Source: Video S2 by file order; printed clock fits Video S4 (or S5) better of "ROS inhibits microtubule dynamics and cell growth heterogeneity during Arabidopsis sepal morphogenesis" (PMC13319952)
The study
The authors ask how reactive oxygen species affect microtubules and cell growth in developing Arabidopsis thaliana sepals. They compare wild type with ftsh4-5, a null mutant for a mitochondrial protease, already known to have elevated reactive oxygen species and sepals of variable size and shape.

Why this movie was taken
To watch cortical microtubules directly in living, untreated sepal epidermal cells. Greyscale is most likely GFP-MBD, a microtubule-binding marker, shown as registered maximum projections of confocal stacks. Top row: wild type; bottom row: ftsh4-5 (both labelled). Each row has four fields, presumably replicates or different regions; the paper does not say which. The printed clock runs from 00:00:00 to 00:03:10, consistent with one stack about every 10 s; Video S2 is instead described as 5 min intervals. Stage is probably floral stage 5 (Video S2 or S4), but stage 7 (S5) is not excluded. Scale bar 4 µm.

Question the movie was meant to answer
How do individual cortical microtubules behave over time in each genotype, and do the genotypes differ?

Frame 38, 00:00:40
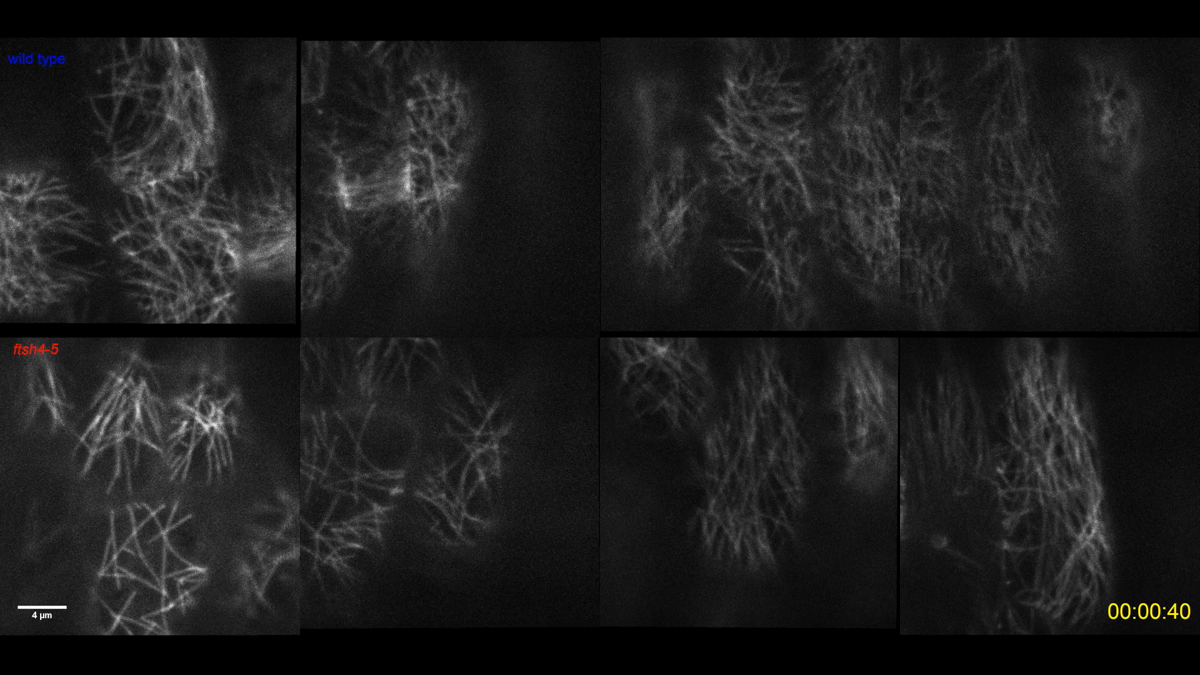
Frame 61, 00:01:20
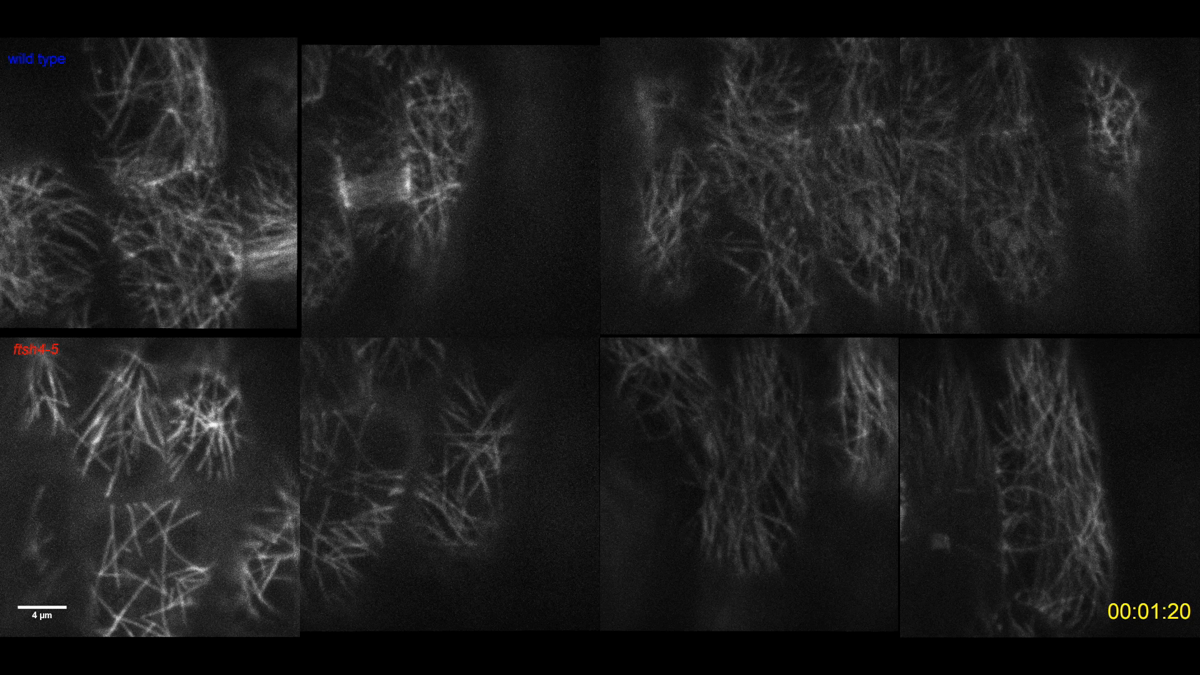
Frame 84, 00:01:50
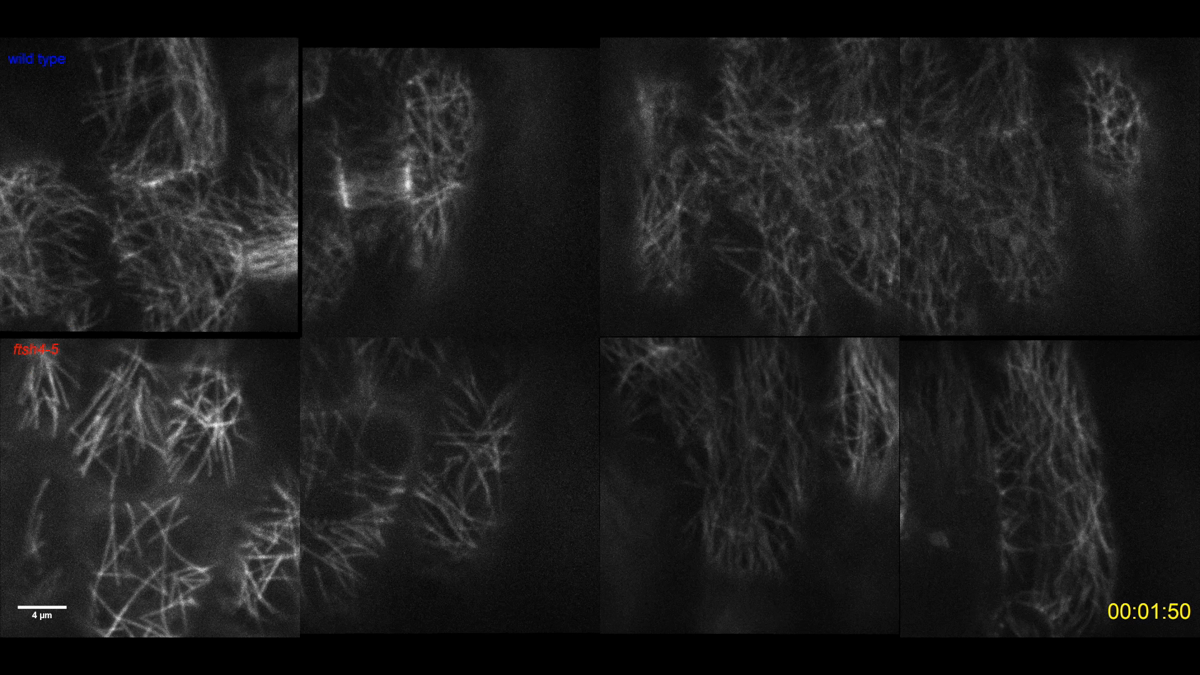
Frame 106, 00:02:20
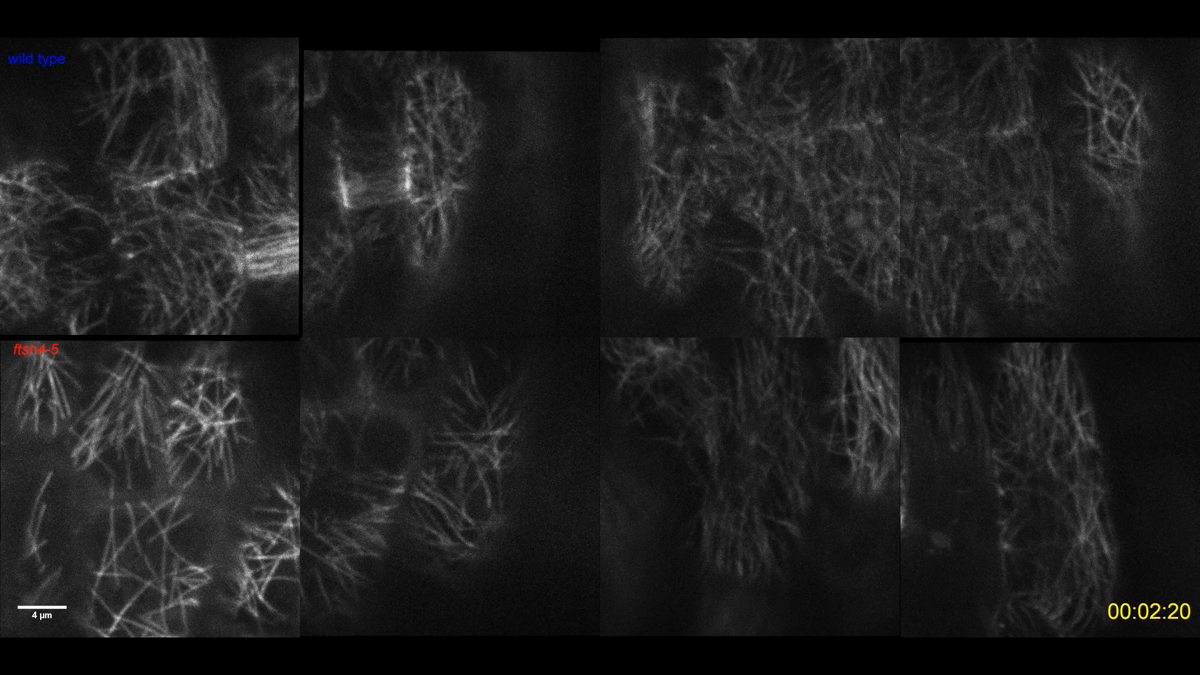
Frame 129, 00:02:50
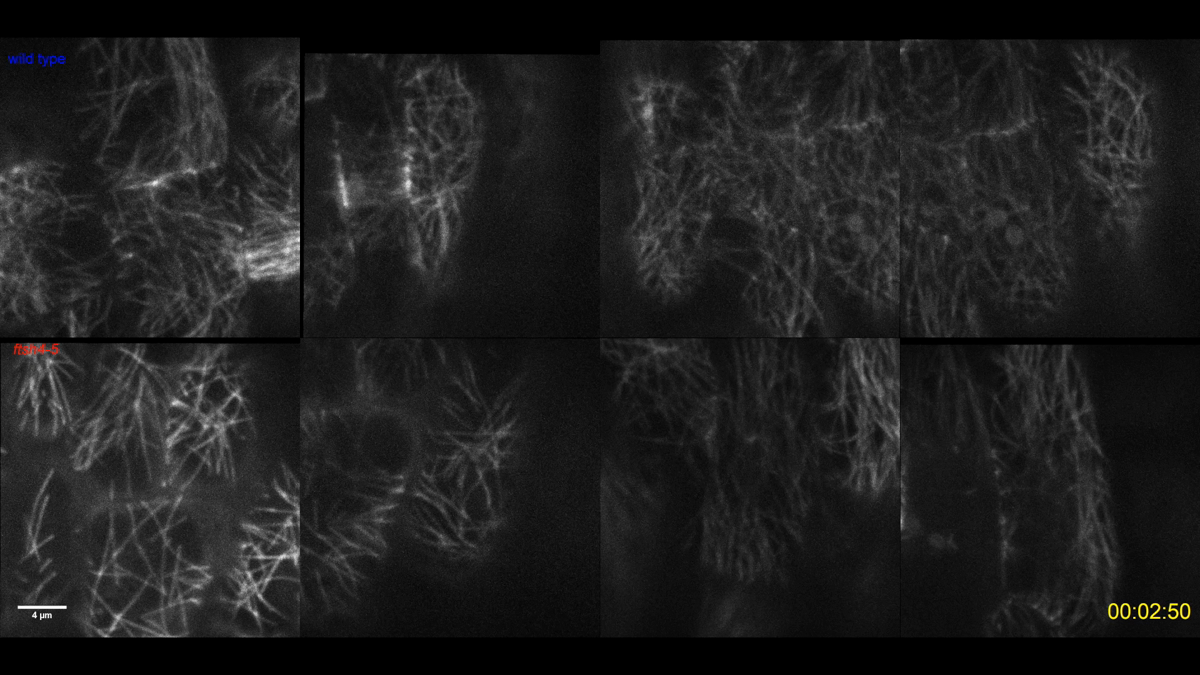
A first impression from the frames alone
Solid bar gives way to dots along one side wall, as in a preprophase band seen in section. Frames: in the first field a hazy parallel bundle sharpens and stays strong while the rest of the field dims. In the second field the connecting strands fade but both edges persist. The edge nearer the first field is a short solid bar where the strands meet it, and a fainter row of dots continues from it along the same wall. Knowledge: a preprophase band is a dense cortical ring, so deeper views should show its face and then two compact side bars. Inference: two ordinary side walls should look similarly dotted along their length, so a bar confined to the band favours a ring. If the fields were recorded in sequence, they would be successive depths through one ring. Microtubules beside the bundle are still present on one flank, which would suggest an early or uneven band.

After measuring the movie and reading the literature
A sepal cell caught preparing to divide
Two of the four wild-type views most likely show the same sepal cell, ringed by the belt of microtubules that marks where a plant cell will divide, first from the front and then deeper, where mainly its two sides stand out.

Plant cells about to divide gather cortical microtubules into a belt, the preprophase band, at the future division plane. From outside it is a stripe; deeper, two bars on opposite side walls. The tests that would prove one here (a closed ring, a central nucleus, a later mitosis) cannot be run on these 190 s of shallow projections. What follows is one cell, in two of four wild-type fields.

In field 1, a parallel bundle beside the central cell sharpens, rising from 49 to 96 grey levels by 160 s, then 77, while the central cell falls from 49 to 15; the bundle is 3.3 µm wide. In field 2, the joining strands fade from 58 to 38 while both side bars persist, each 3.0-3.1 µm long. Matching widths of face and bars are what a ring predicts. The first reader saw the bar-then-dots pattern on one wall; it is on both.

One measurement limits this. Against 11 ordinary walls in mmc5 (concentration 1.2-1.95), the left wall (3.1-3.3) and right wall (2.15-2.4) stand out, but a solid bar in mmc4 with no band reaches 2.37. So only the left wall beats all 12 controls, and a cropped likely band in mmc5 was missed (1.39). The case rests on two equal bars ending one band, not on bar brightness.

Are the fields one cell? Shifting field 2 about 15-16 µm across and 5 µm down superimposes the band, its left wall and parts of two neighbours. With the band masked, the match is 0.43, above all 218 false placements at field 2's start, above 217 midway, but only 0.26 (26 of 218 as high) at its end. This fits field 2 continuing deeper, though the order is inferred. If right, these two wild-type fields are not independent samples.

The change is most simply a shift of focus: new cells appear (5 to 19 and 8 to 14), a cell tip extends (19 to 37), and outer faces fade together; bleaching may add to the fading. Published bands take up to an hour to narrow. The one-sided dotted shoulder may be an early or uneven band, but the lower wall brightens with depth, so tilt explains at least part.

The source paper names bands only as a drug control, Figure S6F-I; Figures 2 and 5 do not label this structure. Depth views of Arabidopsis bands were published in PMC5443160. The reading is probably right, and ordinary.

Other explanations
1. Ordinary transverse interphase microtubules with dotted side walls. FOR: mmc5 wild-type field 3. AGAINST: there the wall is dotted along 23 µm (ratio 1.90); here 2.4 and 3.3, confined to 3 µm. About 0.05.
2. Bright wall bars unrelated to a band. FOR: solid bars occur without bands in mmc4 (ratio 2.37, equal to our right wall) and mmc5 ftsh4-5 field 1 (1.21). AGAINST: two bars of equal length at the two ends of one band of the same width. About 0.04. A solid bar alone is not diagnostic.
3. Two different cells in the two fields. FOR: correlation at field 2's last time point is not significant. AGAINST: early and middle matches and shared wall corner. About 0.10; field 2 alone would still look like a band.
4. Phragmoplast or spindle. AGAINST: signal is cortical; mitotic arrays in mmc5 are bright and internal. About 0.01.
5. One-sided shoulder: uneven or early band versus tilt of the cell. The left wall below the band brightens 24 to 38, so the lower half lies deeper and tilt explains at least part. Unresolved; tilt about 0.6.
6. Band maturing during the record. AGAINST: several separate cells change section in the same 190 s; published narrowing takes up to 1 h. Not excluded as a small contribution.

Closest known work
Nearest: PMC5443160 (opened). Figure 6c-d shows top, middle and bottom views of wild-type Arabidopsis bands, by its text and caption (the image itself was not viewed). Same: band face then side views. Wild-type bands narrow within up to 1 h; all of over 50 were normal, while katanin mutants show one-sided, splayed or incomplete bands. Different: cotyledon, GFP-TUA6, deliberate sections. What is left as new: only one more example, in a sepal with GFP-MBD.
PMC13319952 (source, opened): bands in the same organ and marker, Figure S6F-I, as drug controls.
PMC13539979 (opened): says the band marks the cortex in prophase; cambium lacks it.
PMC13615675 (abstract only): incomplete bands in maize katanin mutants.
PMC2867943 (abstract only): sepal division variability by time-lapse.

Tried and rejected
Seam test across adjacent panels found nothing and cannot detect overlapping fields. Unmasked correlation over all shifts gave no decisive match; small-overlap peaks won. The masked test was centred on a placement first found by eye, and its null used the same local search. A first profile script returned nothing and was rerun. The concentration metric missed the cropped likely band (1.39) and scored a band-less mmc4 bar at 2.37, so I no longer claim that both walls exceed ordinary walls. Band maturation was rejected as the main cause of change.

